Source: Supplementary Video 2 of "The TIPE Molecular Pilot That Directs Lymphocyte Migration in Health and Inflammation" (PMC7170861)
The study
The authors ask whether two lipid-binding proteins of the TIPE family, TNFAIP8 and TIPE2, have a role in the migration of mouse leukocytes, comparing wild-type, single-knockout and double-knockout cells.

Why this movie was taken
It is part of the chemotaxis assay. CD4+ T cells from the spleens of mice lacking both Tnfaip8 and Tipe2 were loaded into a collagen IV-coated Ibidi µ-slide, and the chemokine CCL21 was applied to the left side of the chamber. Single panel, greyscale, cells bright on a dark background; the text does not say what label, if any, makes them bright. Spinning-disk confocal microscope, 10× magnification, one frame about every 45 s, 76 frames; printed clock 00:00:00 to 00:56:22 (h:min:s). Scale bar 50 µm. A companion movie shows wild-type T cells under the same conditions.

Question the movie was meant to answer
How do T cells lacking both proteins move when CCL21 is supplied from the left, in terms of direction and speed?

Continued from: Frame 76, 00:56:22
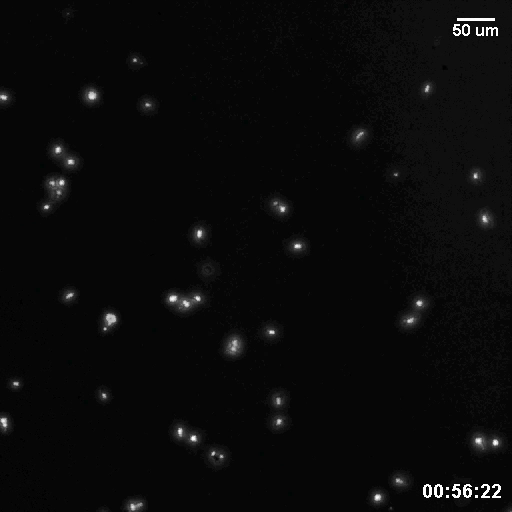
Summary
These CD4+ T cells lack both TNFAIP8 and TIPE2. In normal T cells, CCL21 acts through CCR7 and Gαi to bias actin growth at the front and myosin contraction at the rear. At 00:00:00 most cells are compact, but by 00:03:45 many crawl, the fastest at about 16 µm/min. Crawling continues at an average of 6–6.5 µm/min to 00:56:22, so neither protein is essential for it.

Direction stays divided, and differs by region. Cells in the half far from the source drift toward CCL21 at about 1.5 µm/min in all four quarters of the recording, whereas those in the near half have no net source-ward drift (about −0.4 µm/min). A broad source-ward tilt at 00:29:18 had gone by 00:33:04, and close neighbours often took opposite headings (00:23:17, 00:48:05). Polarity itself held up: the large tailed cell kept a rear spot, probably at a uropod, from about 00:17 to the end through repeated turns. Another cell lost its spot, sat round from about 00:10:30 to 00:34, then repolarized with a new spot and crawled off. Contacts formed and broke repeatedly; the upper-left group grew to four cells by 00:29:18 and had separated by 00:39:04. A few cells barely moved.

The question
Speed is clear: cells average 6–6.5 µm/min, with runs of 10–17 µm/min. Direction is weak: over all tracks, net drift toward CCL21 is about 0.25 µm/min (95% range −0.4 to 0.9), or 0.04 of the path travelled. In the companion film, taken as wild type, cells are as fast (6.2 µm/min) but drift source-ward at 1.6 µm/min (1.3–1.9), 0.26 of the path. The gap is widest near the source (2.1 against −0.4 µm/min), remains when only well-separated cells are counted, and is absent far from it (both about 1.5). So losing both proteins appears to leave the motor intact and weaken steering, mainly near the source; desensitization there is one possible reason. Limits: one film each, wild-type cells about three times denser and loaded mostly on the far side, few far-side knockout cells, an invisible gradient, no CCL21-free control, and films matched to genotype by file order. Cell counts do not help: neither film shows build-up on the source side.

Human naive CD4+ T cells can chemotax over long distances to CCL21 (PMC10562802), while human T cells in a CCL19 gradient mainly speed up without direction (PMC8033042), so fast crawling alone is not evidence of steering.

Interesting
The large tailed cell carries its rear spot through many turns; the spot sometimes anchors, then releases (00:39:04, 00:55:36–00:56:22). This could mean that uropod adhesion and contraction work without either protein. I am moderately sure about the behaviour, less about the structure; an attached fragment is possible, and one far-side spot was a separate particle that a cell merely crawled over. Test: image uropod markers (CD44, phospho-ERM) with myosin II inhibition.

Cell contacts increase: pairs closer than 25 µm average 1.7 in the first quarter and 4.1 in the last, peaking at nine near 00:54, against two to three expected from shuffled positions. The companion film shows no excess over chance. CCL21 could be raising integrin-mediated adhesion, or cells may simply be converging in the middle, where numbers rise from about 7 to 14. The counts are small and the cause unsure. Test: compare contact lifetimes with simulated random encounters and with LFA-1 blocked.

Inactive-looking cells are of two kinds. Round or ring-like looks can reverse, after over 20 minutes in the repolarizing cell or within one frame in moving cells (00:08:16, 00:51:51). One ring-like and one two-spot cell stay put throughout and could be dying or non-responding. Confidence is low. Test: viability dye, CCR7 staining and z-stacks.

